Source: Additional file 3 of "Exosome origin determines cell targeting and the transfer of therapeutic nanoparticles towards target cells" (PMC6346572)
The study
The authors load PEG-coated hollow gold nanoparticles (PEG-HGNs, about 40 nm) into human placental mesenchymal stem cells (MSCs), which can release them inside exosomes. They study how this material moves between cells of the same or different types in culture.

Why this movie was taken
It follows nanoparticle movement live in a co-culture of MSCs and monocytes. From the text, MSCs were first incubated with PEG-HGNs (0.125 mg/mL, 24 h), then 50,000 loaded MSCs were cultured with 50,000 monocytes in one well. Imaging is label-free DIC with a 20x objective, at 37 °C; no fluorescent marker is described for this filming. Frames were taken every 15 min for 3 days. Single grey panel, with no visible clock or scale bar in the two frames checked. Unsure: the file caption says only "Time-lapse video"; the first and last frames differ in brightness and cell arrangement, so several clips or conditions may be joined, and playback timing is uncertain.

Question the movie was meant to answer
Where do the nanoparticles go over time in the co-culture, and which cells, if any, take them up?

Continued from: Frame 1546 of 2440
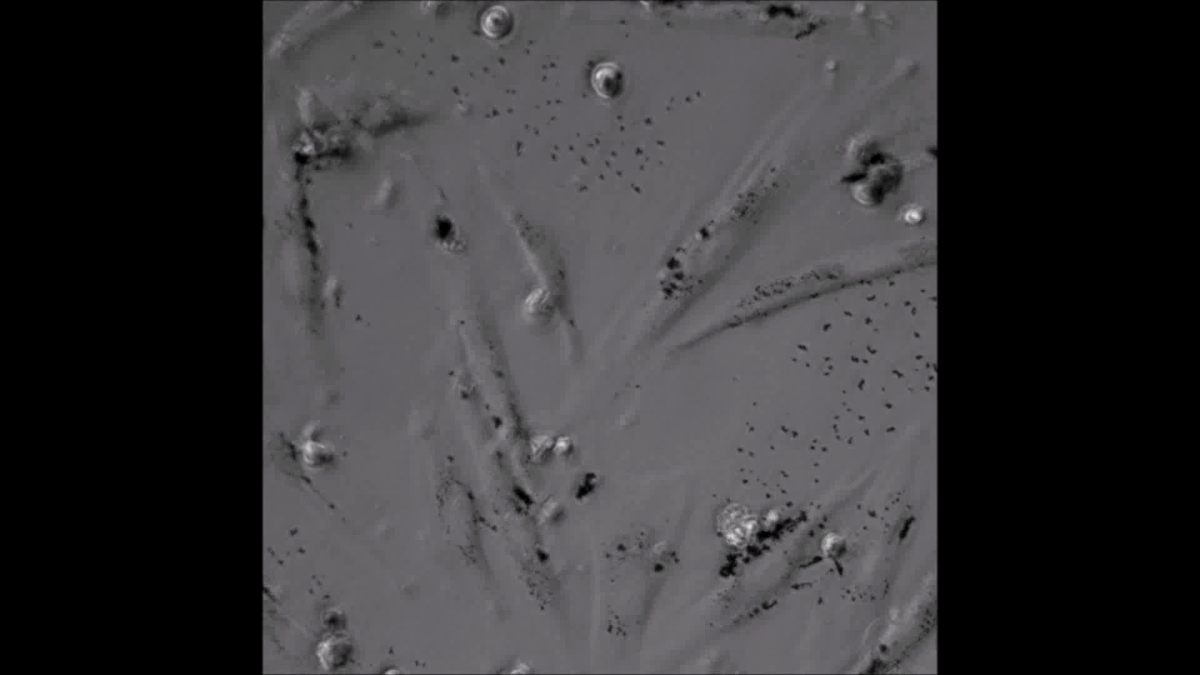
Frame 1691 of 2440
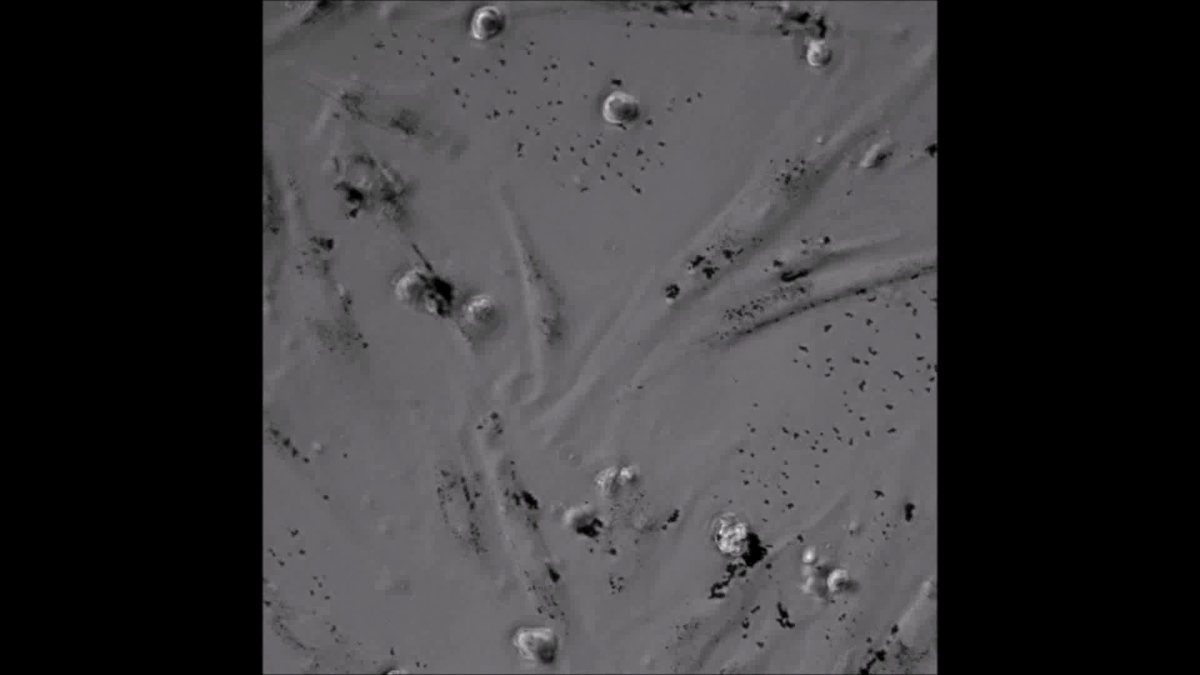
Gold is being pulled between touching cells, by traction as much as by carriage. On the left, a loaded granular cell stretches down to the dark core and the two align, then separate again. The core ends against a smooth round cell, with a dark strand trailing back toward a spread, still speckled cell. Aggregates on the neighbouring spindle also briefly form a chain toward this group before it breaks, which fits sticky external clumps pulled by opposing contractions.

Near the centre, a loose clump now sits as a crescent against another round cell. Both are plausible monocytes beginning engulfment, but adhesion at the surface looks the same and the gold's source remains unknown. The dense bar likewise compacts against its granular round neighbour.

The two-lobed body at the upper right respreads, and its load separates into two strands, favouring division over simple retraction, though two overlapping cells could do this. A refractile cell crosses the right patch and leaves most specks behind, so my "crawling contact" rule probably requires firm, spread adhesion.

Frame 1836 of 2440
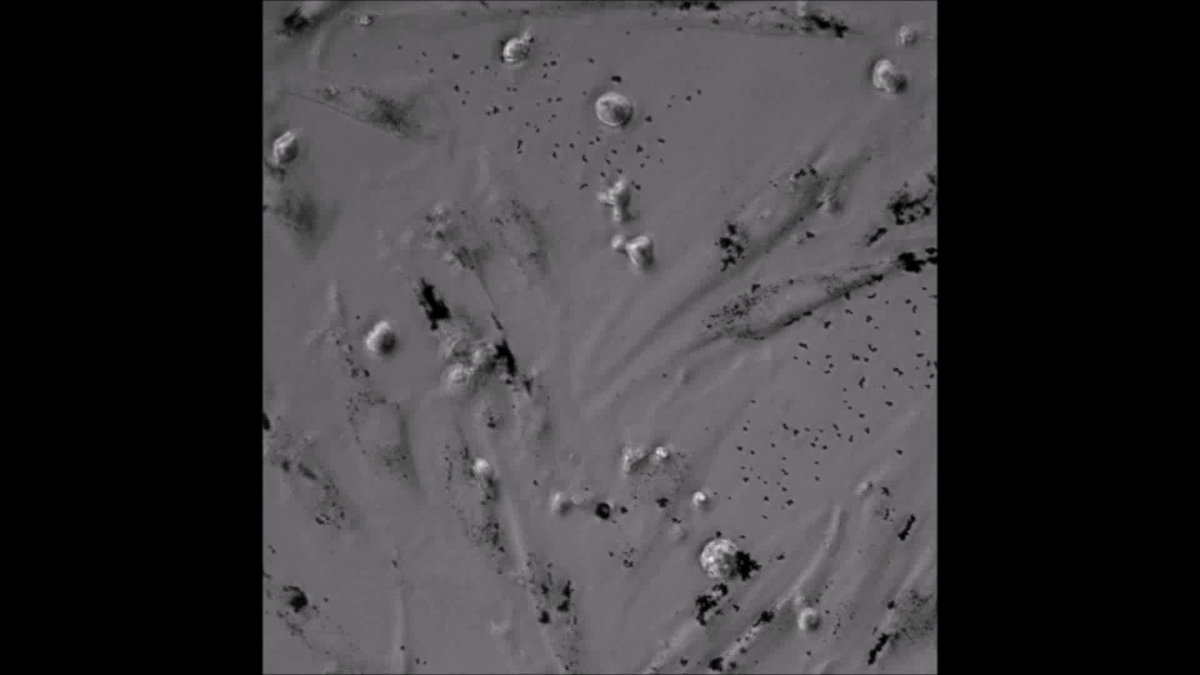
Loaded cells contract together, then redistribute their gold as they respread. On the left, the speckled granular cell reels in along the dark strand until it and the core form one rounded, refractile body. This becomes lobed, flattens, and opens into two elongated loads lying side by side, one still joined by a thin strand to a speckled cell. Division would explain rounding followed by two shares, but so would two adherent cells contracting and separating with torn surface clumps.

The crescent near the centre now sits apart from its round neighbour as a compact clump, which weakens my suggestion that engulfment was beginning. A refractile cell, probably a monocyte, likewise contacts a loaded MSC on the left and rounds up beside it without visible gold; transfer below DIC detection remains possible.

In the upper-right spindle, outlying coarse aggregates move inward along the process and pack against one end of the clear, probably nuclear, oval, the farthest roughly halving its distance; most of the finer grains stay at the other end. Dynein-driven endosomes or rearward flow of surface clumps would both carry cargo inward, so coarse size alone does not mark a surface pool.

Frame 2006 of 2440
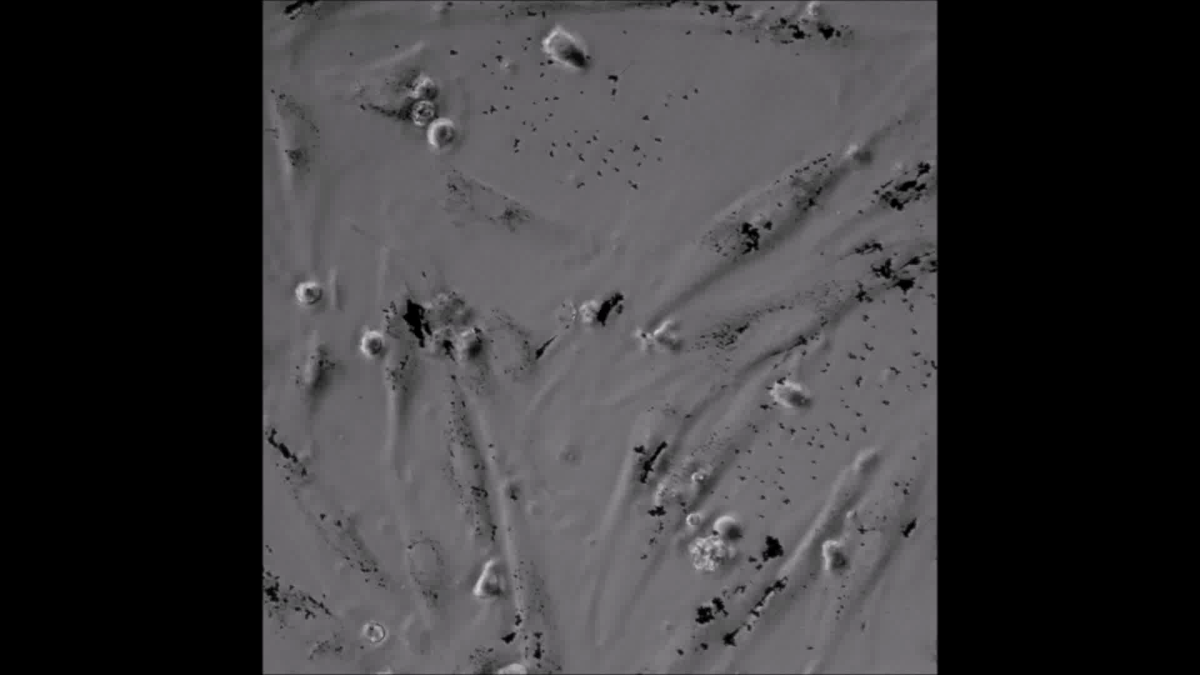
Gold changes carriers again, mostly by mechanical hand-off. On the left, the thin link joining one of the paired loads to the speckled cell breaks, leaving a tadpole-shaped strand. Round cells touch its thick end, come away and return. One, probably a monocyte, then holds a dark crescent, and finally a clump sits beside a small granular body, displaced from a remnant strand on a flat speckled cell. This is a candidate hand-off to a monocyte, but the clump lies outside any clear cell outline, so towing or incomplete engulfment fits better than proven uptake.

Also on the left, a spindle cell carrying mainly fine grains, probably an MSC, rounds into a sphere, cleaves and respreads as two cells. Fine grains are visible in both, as expected if many were held in endosomes and shared at division.

The central compact clump joins a thin spindle, probably an MSC, and lengthens with it. Below the right patch, the granular round cell ends separated from its dense clump, arguing that prolonged contact had not meant engulfment. The long-stationary round cell in the upper patch finally departs, leaving most specks in place, as expected for weak substrate contact. Exosomal transfer remains untested at this resolution.

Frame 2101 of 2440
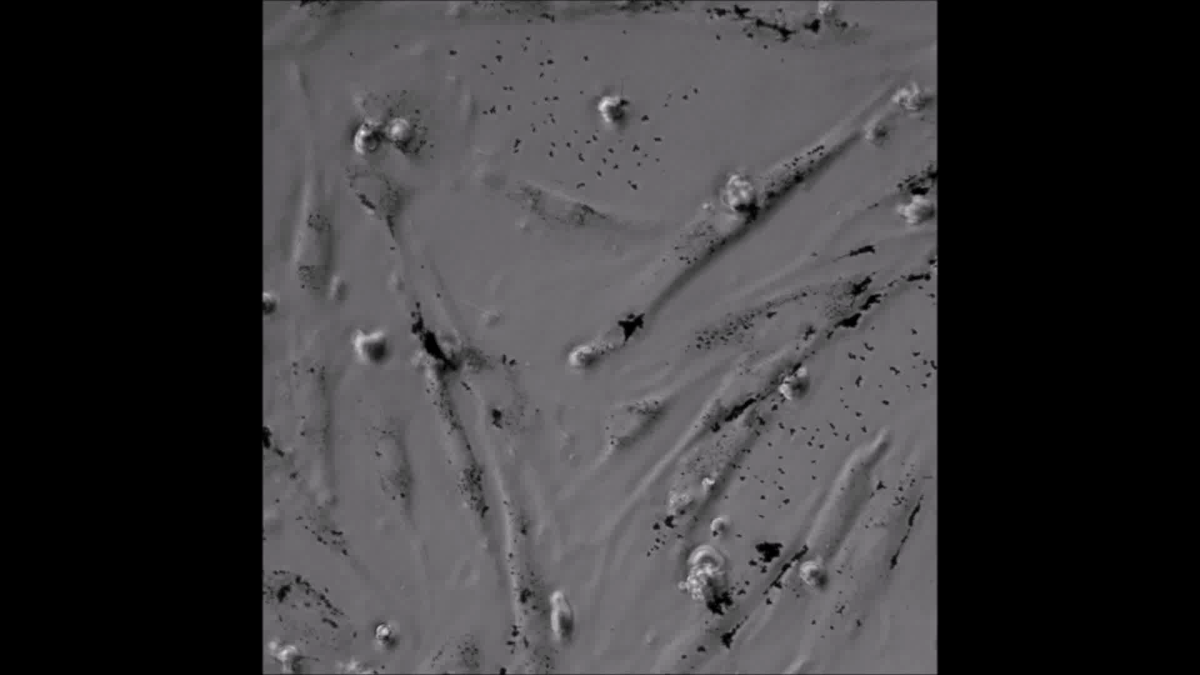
The spindle MSCs take over coarse gold that lay beside smaller cells. The central clump leaves its small granular companion and is drawn up to the tip of the long upper-right spindle. The tadpole strand comes in beside it, and the pieces merge into one mass while a round cell remains farther out. That pattern of merging and relocation fits sticky external aggregates pulled in by actomyosin traction, and it further weakens my suggested hand-off to a monocyte.

On the left, a cell carrying mainly fine grains crawls out of the loaded group on a thinning trailing process. The dense mass stays with the spindles and stretches along their axis, again separating a tightly held, possibly endosomal pool from loose coarse clumps. Beside the right patch, the dark bar likewise lengthens into a chain along an MSC.

Refractile cells, probably monocytes, roam across the upper patch and onto loaded spindles. They leave the patch largely intact. One now overlies a coarse clump, but contact there is not evidence of uptake.

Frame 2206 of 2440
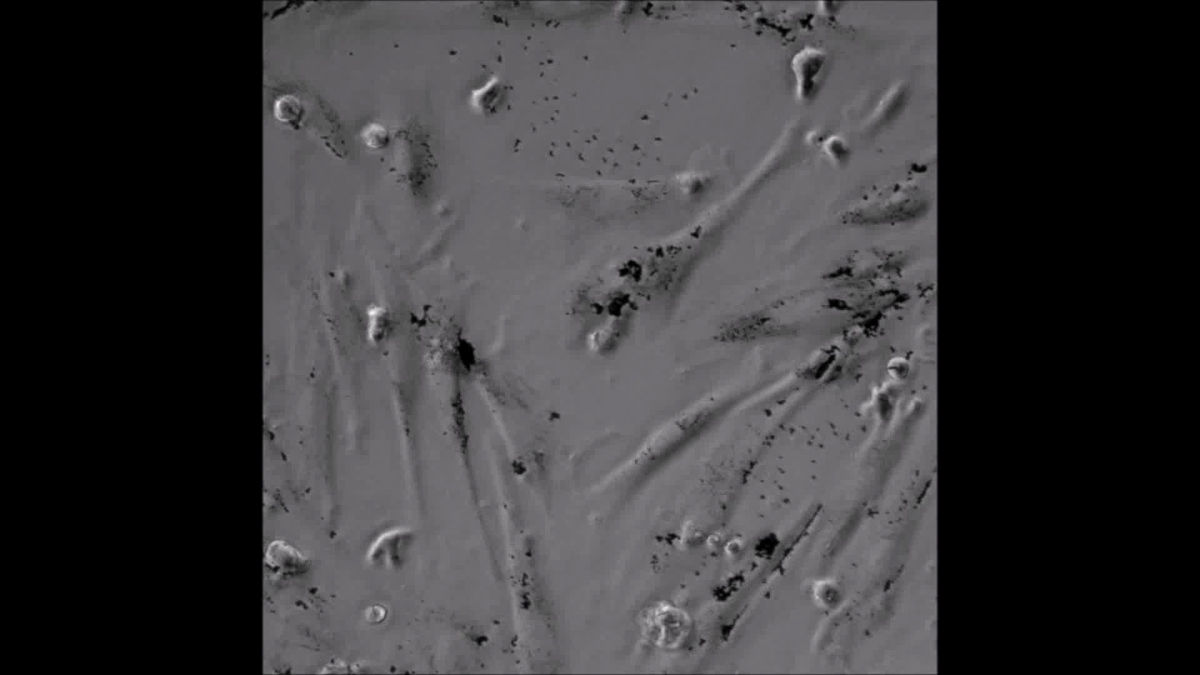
The heavily loaded upper-right spindle, probably an MSC, rounds up, cleaves and respreads, and its gold comes through still attached. It shortens within about an hour into a large refractile sphere, leaving one long, thin process along its old axis. The sphere then splits into two bodies with coarse gold lodged in the cleft, and both flatten. Mitosis fits best: adhesions are dismantled while cortical actomyosin tension rises, and cytokinesis follows. The respread bodies still overlap, with several coarse clumps and scattered grains between them and a small granular body at their edge, so contraction of overlapping cells is not quite excluded.

The refractile cell that overlay this spindle's coarse clump leaves early, and the clump stays behind, so that contact was not uptake. Below the right patch, the large granular cell likewise moves off its dense clump.

The upper patch largely keeps its pattern, but the right patch thins at its upper end, where round cells and a spread process now overlap. The process more probably did the clearing, though their contributions cannot be separated. Exosomal transfer remains unshown.

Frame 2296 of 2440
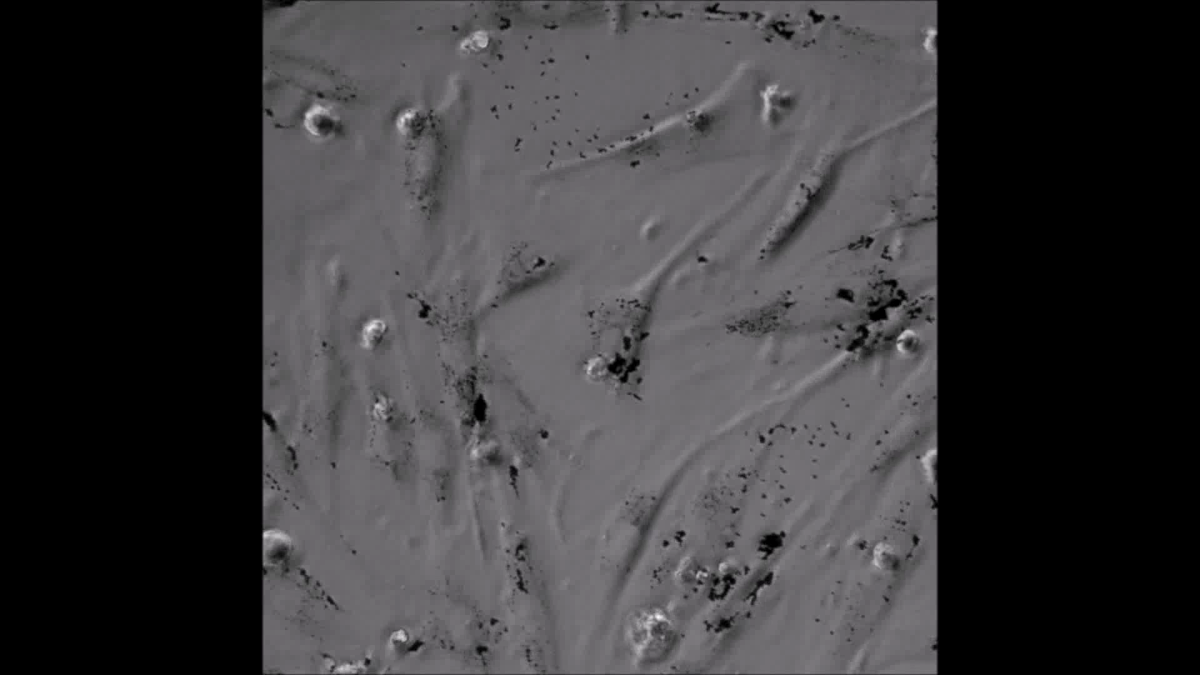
The spindle that rounded up and cleaved earlier, probably an MSC, now resolves into two cells, which supports mitosis. The two bodies lie side by side, then part: one crawls quickly to the left-hand group carrying mostly fine grains and a tip clump, while the other keeps most coarse aggregates around a clear, probably nuclear, oval. Only about a quarter of the dark area leaves with the first cell. If they are daughters, the gold is inherited unevenly. Coarse clumps caught in the cleft could fall to one side by chance, but other studies also report unequal inheritance of internalised nanoparticles (PMC7671523), so this does not show that the gold was outside.

Coarse strands bridge the second cell and its small granular neighbour, then gather between them. That fits opposing traction, with no visible engulfment.

In the left-hand group, the dense mass advances along the spindles and the refractile body beside it ends up beyond it. At the upper patch's lower edge, a flat cell lengthens into a taut spindle and specks line up along it, supporting clearance by spread, adherent cells. Roaming refractile cells, probably monocytes, still show no clear load.

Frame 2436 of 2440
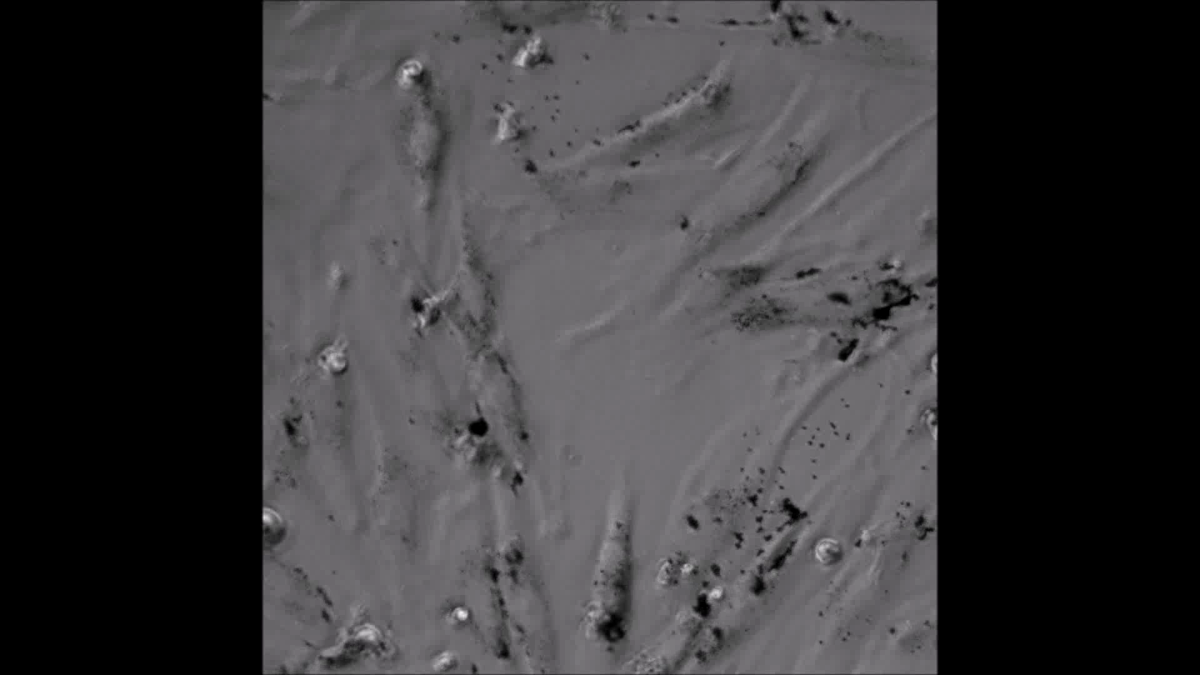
The cell that kept the coarse gold, probably an MSC, now migrates and takes its load along. It first compacts, then crawls toward the lower edge and stretches into a spindle with a tapering tail, leaving almost no specks on its track. Its densest clump ends at the leading end beside a granular lobe, so simple rearward surface flow does not account for all the cargo's movement.

The fine-grained cell leaves the left-hand group and spreads below the upper patch. That patch thins, and a new clump forms beside this cell and the taut spindle. Refractile cells also visit, so "largely intact" no longer holds and their contribution is uncertain.

In the right patch, an arc of specks is drawn toward the flat cell while isolated specks outside hold position, which fits local traction.

On the left, a lobed refractile cell, possibly a monocyte, meets a dark clump; contact is clear, uptake is not. As the movie ends, most visible gold is associated with spread cells, and exosomal transfer remains unshown.

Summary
Spread cells, probably mostly MSCs, gather gold-like aggregates from the substrate, carry them, pull them between one another and divide with them. Each image is held for about 8.6 frames, giving some 285 images; at one per 15 min that is about 71 h (34 frames per hour), which matches the stated three days. At frame 1, spread MSCs and round cells share nearly speck-free ground. By frame 101 (about 3 h), one MSC has divided and dark aggregates have appeared everywhere, including cell-free areas. By frames 411–661 (12–19 h), crawling cells have cleared tracks that do not refill, their loads have grown, and four more cells have rounded up and cleaved with gold aboard. Firm adhesion and actomyosin traction probably detach the clumps, since refractile cells cross patches and mostly leave the specks behind. From frame 971 to 2101 (28–61 h), shared masses split, stretch and merge; around frames 1131–1216 (33–36 h), one cell draws a clump into a strand and a second captures it. At least eight cells divide in view, the last between frames 2101 and 2296 (61–67 h). By frame 2436 (71 h), specks in the upper patch are about half their number at frame 661, the right patch is also reduced, and spindle cells occupy more of the field.

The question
The movie answers this partly. Most visible dark material moves from substrate to spread cells, probably MSCs (frames 411, 661, 2436). Fine grains around a clear, probably nuclear, oval suggest some uptake (frames 1546, 1836), but surface attachment is not excluded. Coarse clumps also pass between cells by traction (frames 1186–1366, 1691–2101) and to daughters at division. Monocyte uptake is not shown. Many round cells touch loads for long periods without visibly darkening, but some refractile cells do move dark material (between frames 671 and 971). The best candidate lifts off a beaded chain near frame 1281 and keeps a dark lobe for about 8 h, until it leaves the field; shading or an attached small cell could mimic this. Candidates at frames 1691 and 2006 later separated. Exosomal transfer is not answered, because DIC cannot resolve exosomes or single 40 nm particles, identify cell types with certainty, or confirm that the specks are gold.

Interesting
1. Aggregates appear over cell-free ground by frame 101. Carried-over or released gold may have clumped and settled, giving neighbours a source that bypasses exosomes. In the paper's other film, grains surround nuclei on nearly clean ground, so such a carpet is not inevitable, though its conditions may differ. I am fairly sure of the pattern, but not the source. Extra washes, cell-free conditioned-medium controls and elemental analysis would test it.

2. Coarse clumps stretch, recoil and change cells (frames 1186, 1366, 2101), while fine grains stay with their cells. This suggests a surface pool and an endosomal pool. My confidence is moderate to low, because coarse aggregates also move in toward the nucleus (frame 1836). Membrane and lysosome labels, gold-etching of external particles and electron microscopy would distinguish them, and blocking myosin should mainly stop clump traction.

3. Division passes gold on without exchange. Two early pairs share it almost evenly (about 45:55 and 43:57 by dark area, before frames 411 and 661), but the last pair splits it about one to three (frame 2296). Unequal inheritance of nanoparticles is known from other cells (PMC7671523) and could create high- and low-load lineages. I am confident of the divisions, less so of the shares, because clumps and shading overlap. Nuclear-labelled MSCs, lineage tracking and per-cell gold measurements would test it.

